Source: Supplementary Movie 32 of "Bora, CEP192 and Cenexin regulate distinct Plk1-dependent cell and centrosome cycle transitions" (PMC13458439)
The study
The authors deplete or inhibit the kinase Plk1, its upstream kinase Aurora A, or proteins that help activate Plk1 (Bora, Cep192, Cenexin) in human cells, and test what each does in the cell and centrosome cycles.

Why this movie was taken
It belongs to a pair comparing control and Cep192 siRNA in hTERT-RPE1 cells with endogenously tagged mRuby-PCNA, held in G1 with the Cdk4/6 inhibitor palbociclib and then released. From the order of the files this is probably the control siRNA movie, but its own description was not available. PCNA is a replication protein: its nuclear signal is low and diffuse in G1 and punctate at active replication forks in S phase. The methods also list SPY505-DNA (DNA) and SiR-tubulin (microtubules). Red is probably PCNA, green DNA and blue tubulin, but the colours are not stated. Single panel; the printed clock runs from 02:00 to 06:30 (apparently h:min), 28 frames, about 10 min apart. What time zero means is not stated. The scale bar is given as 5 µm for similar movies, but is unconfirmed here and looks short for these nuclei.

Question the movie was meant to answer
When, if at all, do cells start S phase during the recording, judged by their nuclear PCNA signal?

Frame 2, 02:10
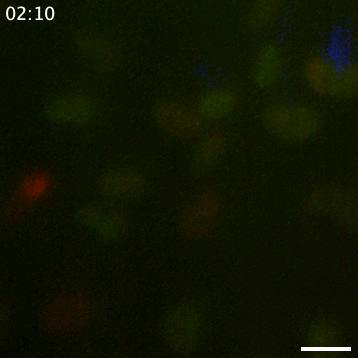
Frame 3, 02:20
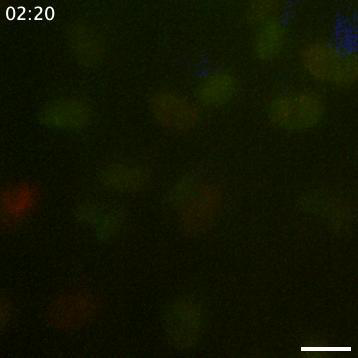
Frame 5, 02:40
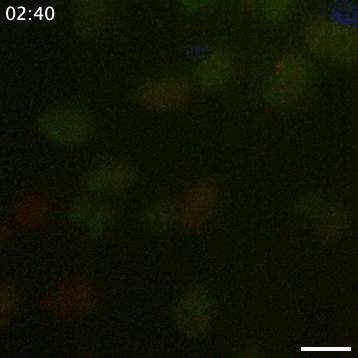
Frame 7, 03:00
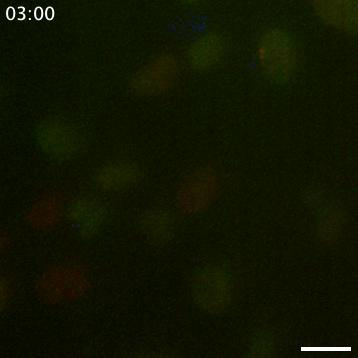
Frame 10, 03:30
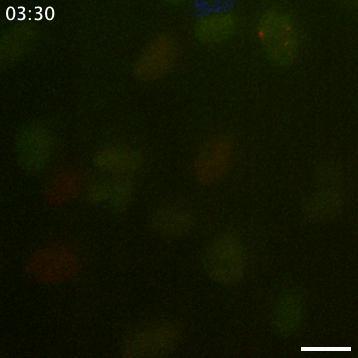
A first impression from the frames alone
PCNA foci turn with one nucleus, spread across it, then vanish within about 20 minutes. Seen: two PCNA signals at 02:20 turn with the nucleus. By 03:30 spots lie on the rim and inside. They are weak at 03:40 and gone from 03:50, while the DNA-channel outline stays clear. Established: late-S PCNA foci are few and large, often at peripheral heterochromatin, and disperse as S phase ends. Inference: this cell finished S phase just when its neighbours looked G1-like, so either it escaped the palbociclib block or the clock does not start at release. Repair sites, aggregates and a change of focus remain possible.

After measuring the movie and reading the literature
One straggler cell finishes copying its DNA early
In a film of cells recently released from a drug-induced pause before DNA copying, one nucleus of about 14 loses its last bright replication spots within about 20 minutes, most simply because it was finishing DNA copying long before its neighbours started; whether it slipped past the drug was not tested.

What could not be tested comes first. There is no direct label of DNA synthesis, no true DNA content, no damage marker, no raw z-stack, and no film of this cell before release. The event is seen; its cause is inferred, and it is one nucleus of about 14.

Before a cell divides it copies its DNA in S phase. PCNA gathers at copying sites as bright spots; late in S phase these become few and large, then disappear as the cell enters G2. Here cells were held before S phase with palbociclib and released; the supplement names this the control-siRNA movie.

One upper-right nucleus does what the first reader described. Its spot signal rises from 236 at 02:20 to 1,319 at 03:30, falls to 472 at 03:40 and is 0-12 from 03:50 to 04:30; after that the nucleus leaves the field. The main spot turns with the nucleus (about 93 against 88 degrees). DNA edges stay equally sharp, and other nuclei in these frames show no comparable spots. One weakness is that 02:10 also lacks spots, so a blank frame is not proof.

The best explanation is the end of S phase, at about 80%. Four cells in Movies 7, 8 and 29 end similarly, and the nucleus has the most DNA dye of those measured. Two things count against it. Its PCNA does not brighten as the paper describes for G2, although it does not do so at once in Movie 8 either. And no dense spot pattern was filmed beforehand, as it was in Movie 7.

The timing is the less certain half. Controls take about 3.9 h over S phase and enter about 6.5 h after release, with no plotted control cell before about 5 h. A cell finishing at 03:45 was therefore well out of step. Whether it started before release or soon after cannot be settled, because S phase length varies by more than an hour. Published work finds almost complete arrest in these cells at 0.1 uM palbociclib or more, and leakage at 0.05 uM (PMC11880160); I did not find the dose used here. Movie 29 holds another early finisher, so 2 of 3 readable release movies have one each, and Movie 33 has none.

This is not new biology. Spots brightening to a maximum and then vanishing at the end of S phase is a published marker with endogenous mRuby-PCNA in RPE1 cells (PMC5464964), and the source paper uses foci loss as its own criterion (Fig. 3). What remains is a technical note: synchrony may be incomplete, and cells already in S phase drop out of an entry-time plot (Fig. 5H).

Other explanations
1. Change of focal plane: 6%. For: 02:10 has no spot; how z-slices became this movie is not stated in the passages read. Against: DNA edges unchanged, five firm blank frames.
2. Repair foci or PCNA aggregates: 11%. For: few spots, no dense pattern filmed, middling diffuse PCNA. Against: brightening then joint loss; high DNA dye. No marker filmed.
3. Debris or compression artefact: 3%. Against: co-rotation, up to 4 foci, persistence.
Given S/G2 exit, for the timing:
4. Clock not starting at release: about 10%. Against: the response letter counts entry from release, Fig. 5G uses the same panel times, and at least one neighbour turns punctate at about 05:20-05:40.
5. S phase begun soon after release and completed quickly: about 25%. Some plotted control S phases are near 2 h by eye. Against: few-spot pattern already by 02:20, and no plotted entry before about 5 h.
6. S phase begun before release (escape): about 65%.

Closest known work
Nearest: PMC5464964 (opened). Endogenous mRuby-PCNA in RPE1: foci grow larger and brighter to a maximum at the end of S, used to mark S/G2. Same reporter, cell type and signature; no palbociclib release in the passages read.
PMC11880160 (opened): RPE1, palbociclib 24 h; almost 100% in G1 at 0.1-1 uM, over 25% entering S at 0.05 uM. Shows arrest can leak at low dose, and also that an adequate dose should leave almost no escapers, which counts against escape if the dose here was adequate.
PMC8922273 (opened): RPE1-FUCCI, penetrant reversible G1 arrest, variable G1 exit after washout. It too counts against common escape.
PMC8596008 (search hit, not opened): palbociclib arrest without p21/p27.
PMC13458439 (source, opened): defines S/G2 by foci loss.
Left as new: only that 2 of 3 readable release movies each hold a cell finishing S by about 5 h, a technical note.

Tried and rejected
Automatic tracking lost the nucleus and counted clock and scale bar as foci; redone with hand-placed centres. The other-nuclei statistics of a check include clock pixels from frame 5 and are not used there; a check is used instead. Movie 7 segmentation merged neighbours from about frame 16, so its later numbers are not relied on; the images are. In Movie 8 the counter finds 1-3 weak foci again at frames 6-8 after zero, so the ending is not perfectly clean even in the positive control. Movie 31 unreadable. Red-to-green overlap at foci is present: local green DoG 6-11 against red 10-43; bleed or denser DNA not separated. PCNA level as a G2 marker was tried and does not decide. My first version put escape before release at about 90%, given S/G2 exit; the spread of S length does not support that, and I have lowered it to 65%. All tool calls are used.

